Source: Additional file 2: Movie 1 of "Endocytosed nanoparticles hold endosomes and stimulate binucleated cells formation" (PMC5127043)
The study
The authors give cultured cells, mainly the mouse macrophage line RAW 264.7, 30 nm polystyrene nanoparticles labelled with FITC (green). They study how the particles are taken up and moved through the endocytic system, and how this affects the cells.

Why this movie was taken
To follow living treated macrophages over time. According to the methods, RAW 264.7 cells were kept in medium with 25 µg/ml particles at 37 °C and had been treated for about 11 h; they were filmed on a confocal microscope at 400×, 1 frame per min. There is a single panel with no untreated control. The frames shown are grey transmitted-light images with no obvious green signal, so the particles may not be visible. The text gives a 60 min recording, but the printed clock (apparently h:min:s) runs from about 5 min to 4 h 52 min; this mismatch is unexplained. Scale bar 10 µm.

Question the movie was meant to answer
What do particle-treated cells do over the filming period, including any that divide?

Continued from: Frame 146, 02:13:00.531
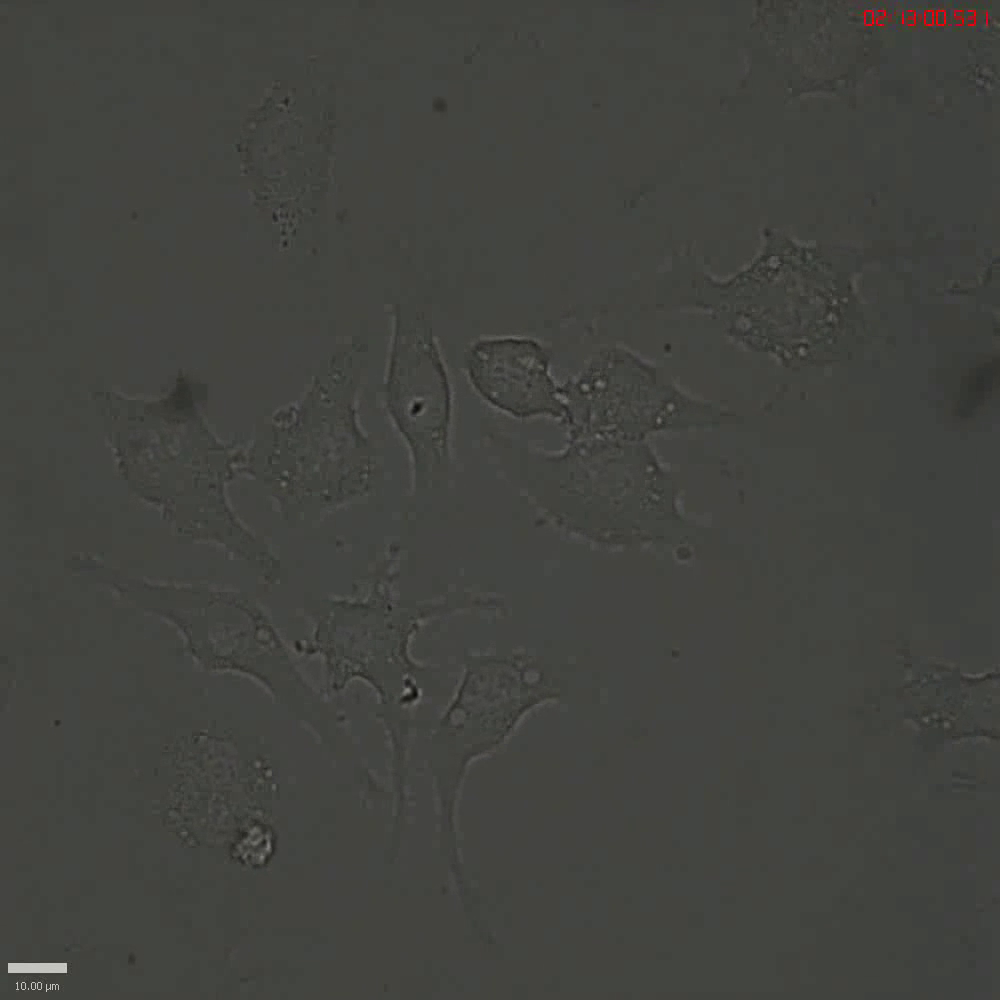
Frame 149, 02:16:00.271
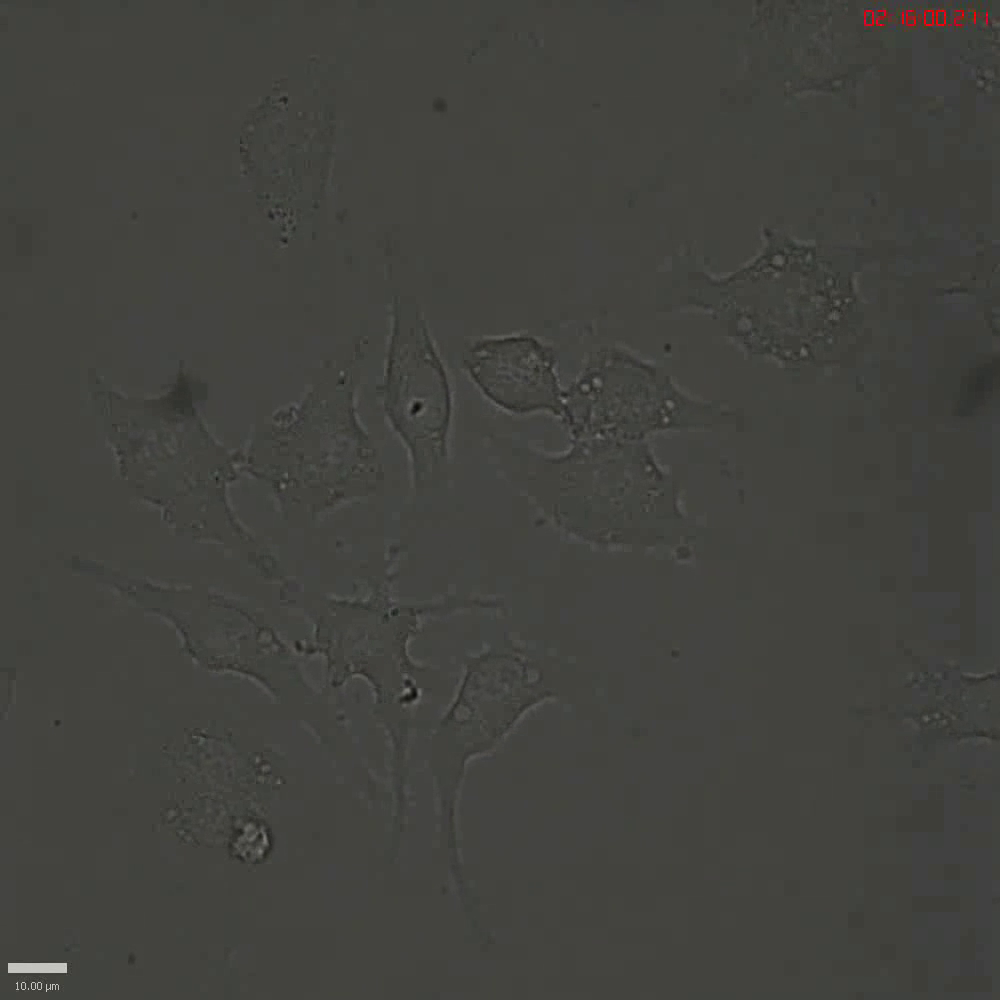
The daughters are still recovering from division, with only small changes over these three minutes. The smoother one partly reverses its last contraction: its outer end draws back into a corner and its body broadens toward its sister. Its adhesions are probably forming and releasing in turn while cortical tension falls. The pointed daughter keeps its long process and paired vesicles. Their contact persists, so abscission remains unproven.

The slender central macrophage gathers its upper process into a narrow point, and the long-tailed cell pushes a short protrusion from its front, both consistent with continuing actin remodelling. The long-tailed cell's front vacuole is less distinct but no narrower, so it has more likely moved out of focus than emptied, and the merged vacuole at the tail base remains single. In the vesicle-rich macrophage beyond the daughters, the peripheral vesicles shift only slightly, showing no clear net transport.

The refractile cluster moves about 1 µm back onto the lower-left cell, so its last outward shift was no evidence against uptake.

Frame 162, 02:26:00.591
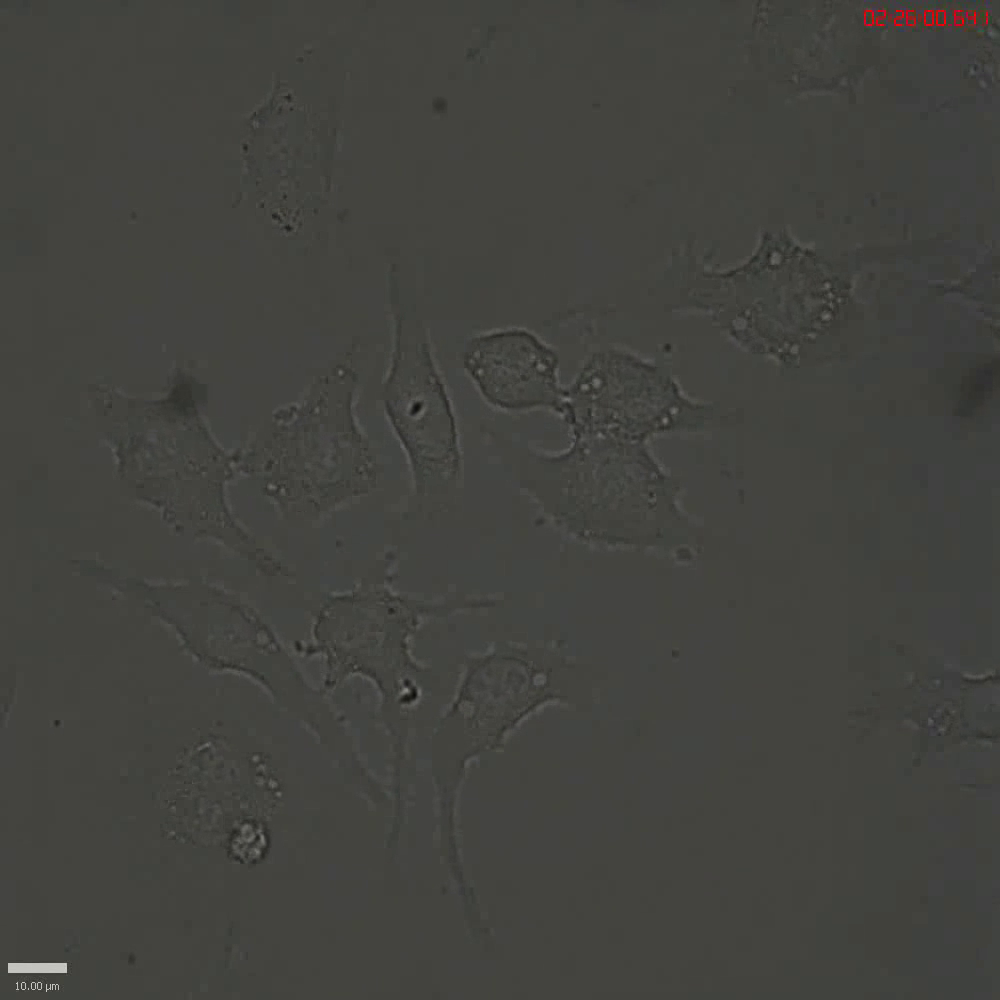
The daughters remain joined at a narrow neck, with both bodies drawing in rather than spreading further. The smoother one loses the corner it had just rebuilt and ends with a rounded outer end. The pointed one becomes fuller and more sharply outlined, and its far process looks fainter. The cleft between them is clearer, which fits cortical tension still outweighing young adhesions and argues against re-fusion, but not for completed abscission. A few vesicles now stand out at both ends of the smoother daughter, so its earlier clear look may partly have been focus, and my suggestion of unequal vesicle inheritance weakens.

In the vesicle-rich macrophage, vesicles remain at the periphery and jostle locally, again without clear net transport. The slender central cell extends its upper process again while its lower body widens. The long-tailed cell's front vacuole is distinct once more, so its earlier fading was probably focus. The lower-left cell looks rounder, its refractile cluster still at the edge and uptake unproven. No new cell enters mitosis.

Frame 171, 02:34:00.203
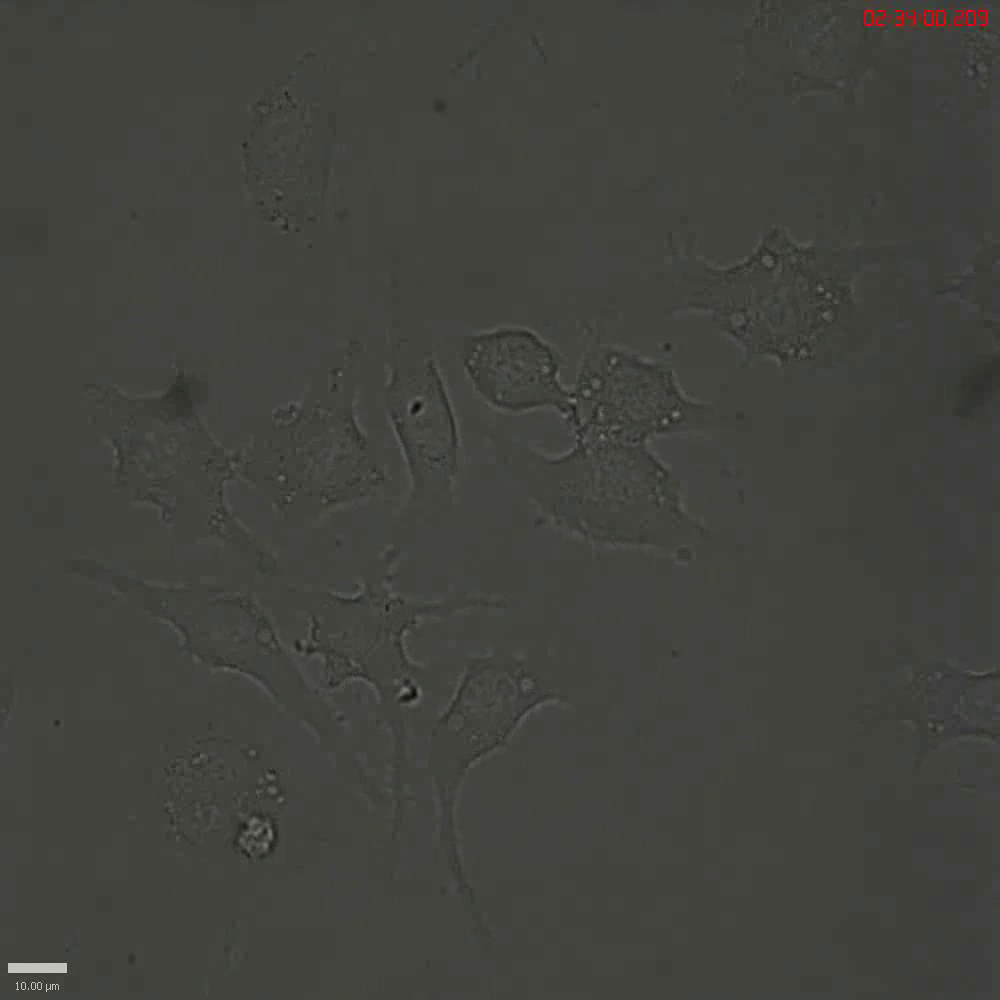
The pointed daughter resumes spreading: late in the interval a faint, streaky sheet appears beyond its upper margin next to its sister and persists to the end. This is probably a new actin-driven lamella with fine filopodia, so the drawing-in I described last time was a pause rather than a lasting contraction. The smoother daughter stays a compact teardrop, still lagging. More vesicles stand out around the neck and the border with the neighbour below, which fits endosomes or lysosomes gathering there, though focus may contribute. The neck persists, so abscission remains unproven.

In the vesicle-rich macrophage, the peripheral row on the right becomes looser and less continuous, but vesicles stay near the margin. They are rearranging locally, without clear fusion or transport to the cell centre.

The slender central macrophage loses most of its long upper process late on, ending with a shorter, broader front, probably through myosin-driven retraction. The refractile cluster shifts along the lower-left cell's edge by 1-2 µm, with uptake still unproven. No new cell rounds up.

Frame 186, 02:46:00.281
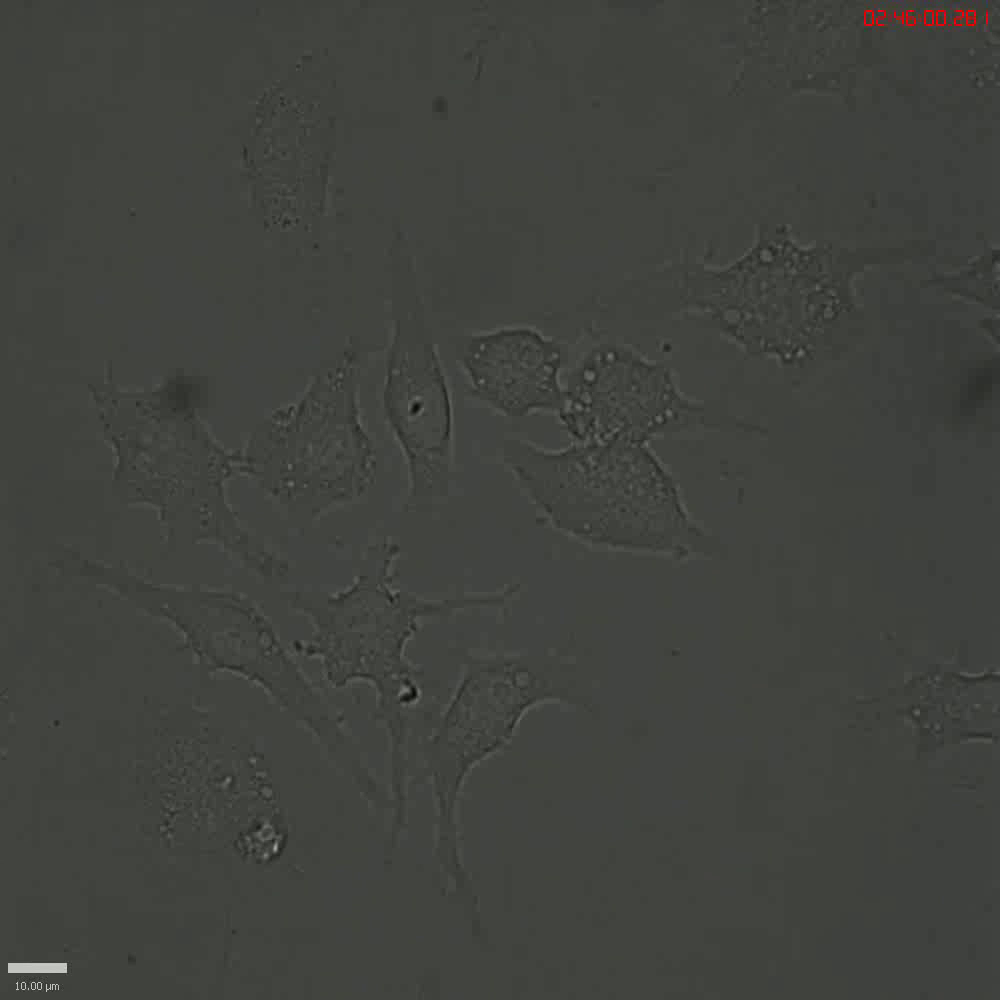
The pointed daughter appears to make a large membrane ruffle or macropinocytic cup: a bright, irregular ring about 4 µm wide arises at its border with the neighbour below, lasts several minutes, then is no longer distinct. In macrophages, actin drives such ruffles to gulp fluid, a possible particle-entry route. No sealed vesicle can be followed inward, and either cell could own the ring, so uptake is unproven. The pointed daughter's far process also reaches further out. Late on, its sister loses the drawn-out neck and becomes broader and more angular, bringing the two bodies closer. This fits renewed spreading, but abscission remains unproven.

The neighbour below tightens into a spindle with crisper margins, pulling in its left tip by about 5 µm within the last few minutes, probably through contraction, while the slender central macrophage re-extends its upper process. The lower-left cell flattens, and its cluster loosens slightly but keeps the same internal bodies, which fits rotation better than breakdown. Vesicles sharpen in several unrelated cells at once in the final frame, so the picture itself has changed and the extra granularity in the vesicle-rich macrophage is not evidence of new vesicles.

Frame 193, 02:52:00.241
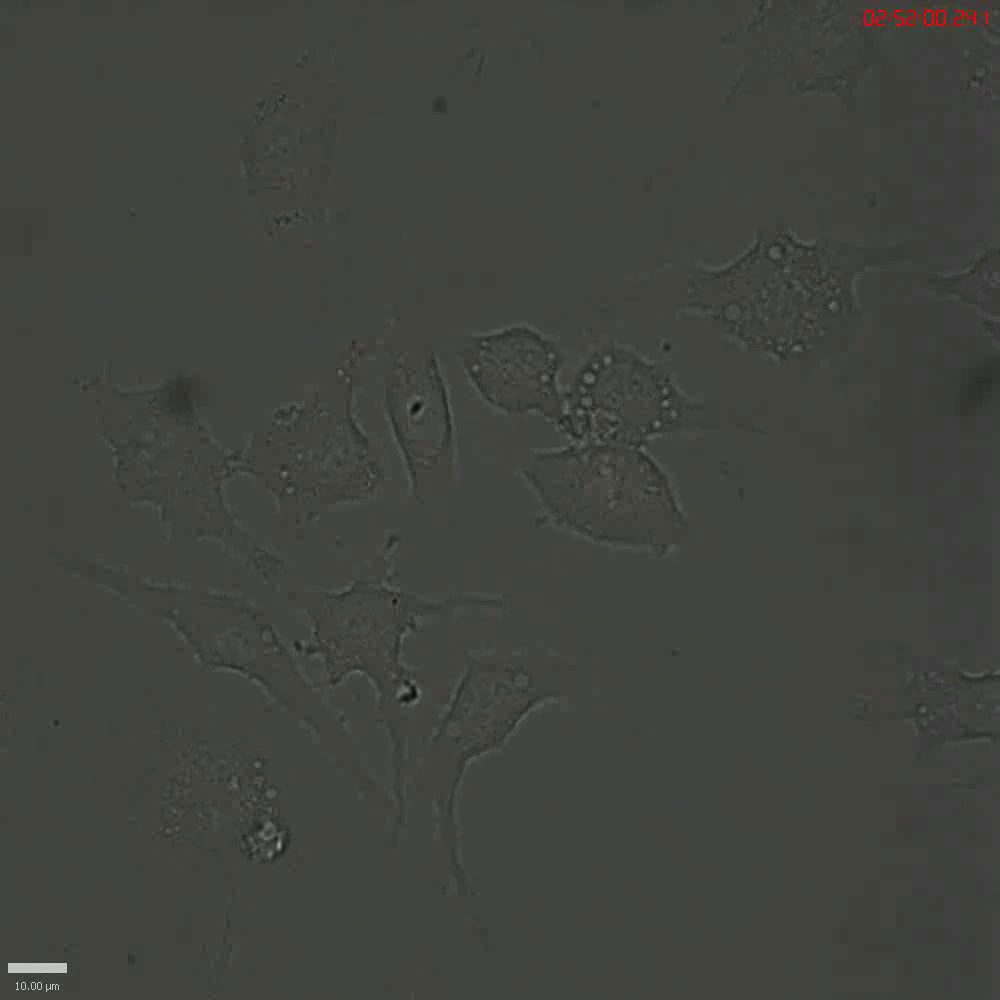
The macrophage below the daughters is contracting along its length. It pulls in its left process by about 3 µm and its right tail by about 5 µm, and becomes a compact lemon shape with vesicles nearer its middle. Myosin-driven tension is probably outpacing adhesion; this could precede mitotic rounding, but the cell still has pointed ends and no spindle is resolved. The slender central macrophage retracts too, losing about 10 µm of its distinct upper process in the second half of the interval, so its last extension was also temporary.

In the pointed daughter, vesicles now form beaded rows on both sides of a smoother, finely granular zone, and the arrangement persists to the end. Endosomes and lysosomes may be packed around the re-formed nucleus, although no nuclear envelope is sharp. Its sister tapers toward the contact again, so abscission remains unproven.

The lower-left cell's cluster keeps the same internal bodies, so it is not visibly breaking down.

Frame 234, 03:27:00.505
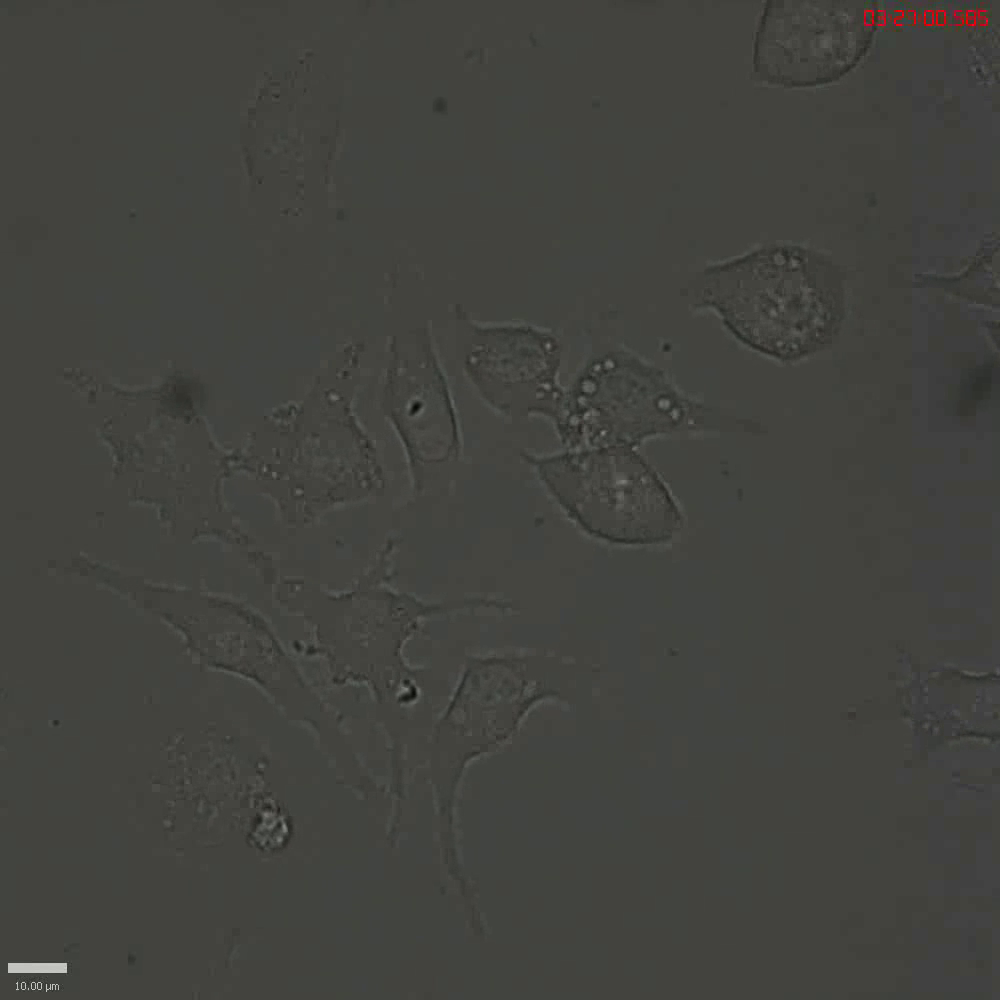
The vesicle-rich macrophage is pulling itself in: its ragged margin smooths and the long process facing its right-hand neighbour withdraws over roughly the first half hour, leaving a pear shape with a thin rim on that side. Its vesicles, previously peripheral, now lie mostly in the middle. Dynein may be carrying endosomes and lysosomes inward, but retraction of the margin would also gather them, and focus may contribute.

The macrophage at the upper edge of the field changes faster, drawing in its ragged skirt late and becoming a smooth-edged dome within about the last ten minutes. This resembles the earlier cell's mitotic rounding, but no chromosomes are resolved and part of the cell is outside the view. The cell below the daughters stays compact and then lengthens slightly, so its contraction has not led to division.

Each daughter of the first division now shows an oval, mottled zone with dark spots, probably a re-formed nucleus with nucleoli. Near the pointed daughter's far process, one vesicle swells to about 2 µm while its three neighbours all stay visible until the last few minutes. Fusion with those neighbours therefore cannot explain the swelling; fluid uptake or fusion with vesicles too small to see could. The daughters still touch.

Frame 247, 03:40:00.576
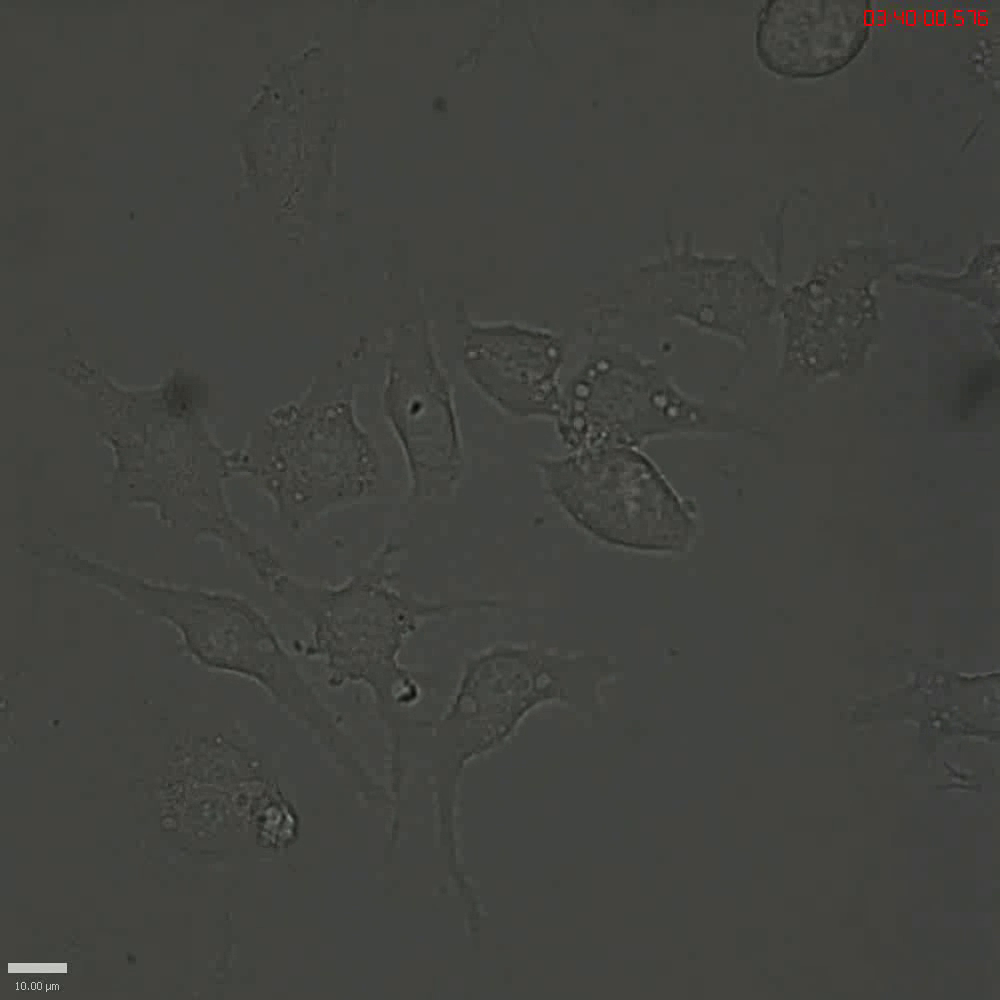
The vesicle-rich macrophage has probably divided. It remains a single pear-shaped body for the first few minutes, then within a few more becomes two lobes of similar size joined at a notch, which narrows to a small contact by the end. Both lobes flatten almost at once, and the smoother one puts out fine spikes and a thin sheet. This fits cleavage followed by rapid re-adhesion, and recasts the drawing-in I described last time as probable incomplete mitotic rounding. No ring or nuclei are resolved, so one cell re-spreading as two lobes remains possible, and abscission is unproven.

Most vesicles lie in the lobe nearer the right-hand neighbour, with only one prominent vesicle in the other. If these are daughters, endosomes and lysosomes were probably inherited unequally, though focus and flattening could exaggerate this.

The macrophage at the upper edge tightens into a smoother oval without furrowing, strengthening the case for mitosis. The right-hand cell of the touching left pair retracts its upper process, and its vesicles now stand out around its margin.

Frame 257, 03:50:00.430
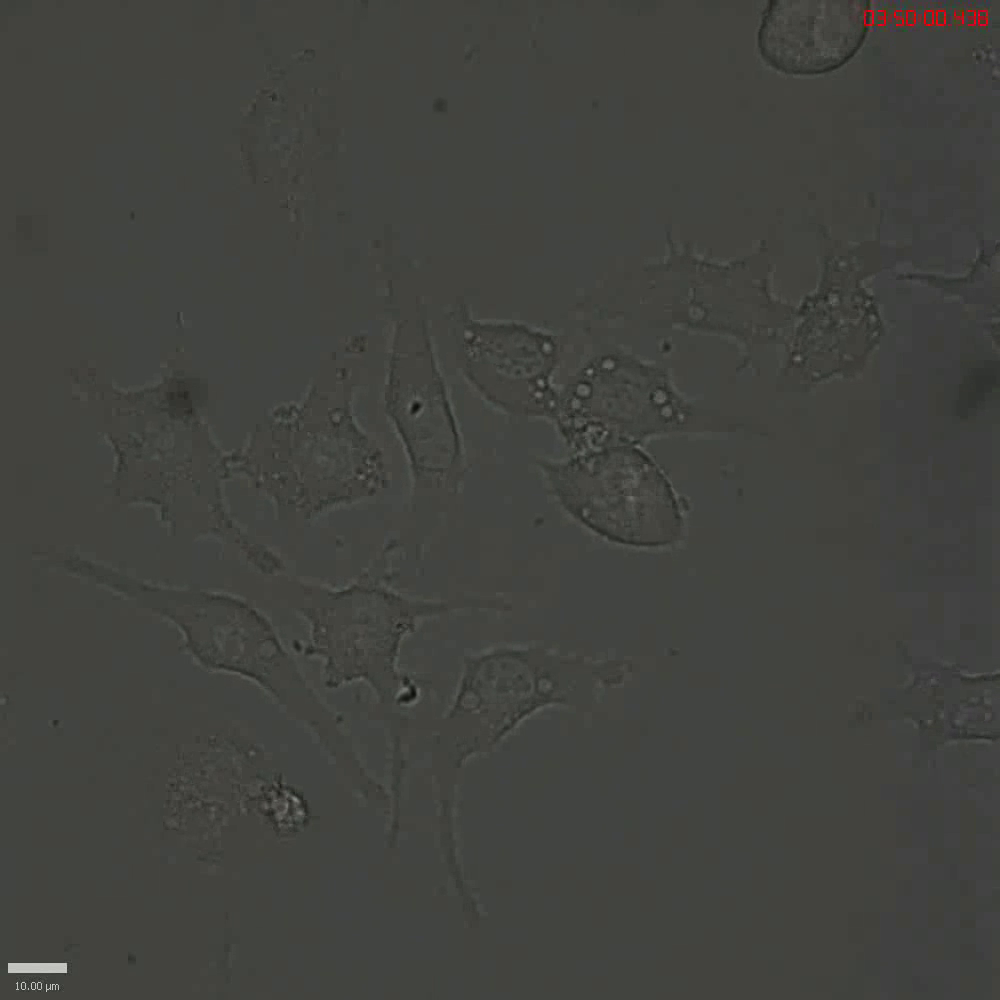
The two probable daughters of the vesicle-rich macrophage stay separate and re-adhere in different ways, which supports division over one cell re-spreading as two lobes. The vesicle-poor one keeps flattening: its smooth upper edge breaks into concave arcs between short spikes, as expected when cortex is pulled taut between new adhesions. Its sister spreads less, and in the second half it gathers into a rounder body with a narrower upper process, probably because contraction outweighs young adhesions. The vesicle imbalance persists, which suggests that it is not just a passing focus effect. The two still touch, so abscission is unproven.

The macrophage at the upper edge remains a tense oval without furrowing. A faint lighter band appears across it late on, but I cannot call it a chromosome plate. The cell below the first daughters pulls in its blunt end by about 2 µm and becomes more egg-shaped, without fully rounding.

The right-hand cell of the touching left pair rebuilds its upper process, so its earlier retraction was temporary. The refractile cluster shifts outward again by 2-3 µm, with uptake still unproven.

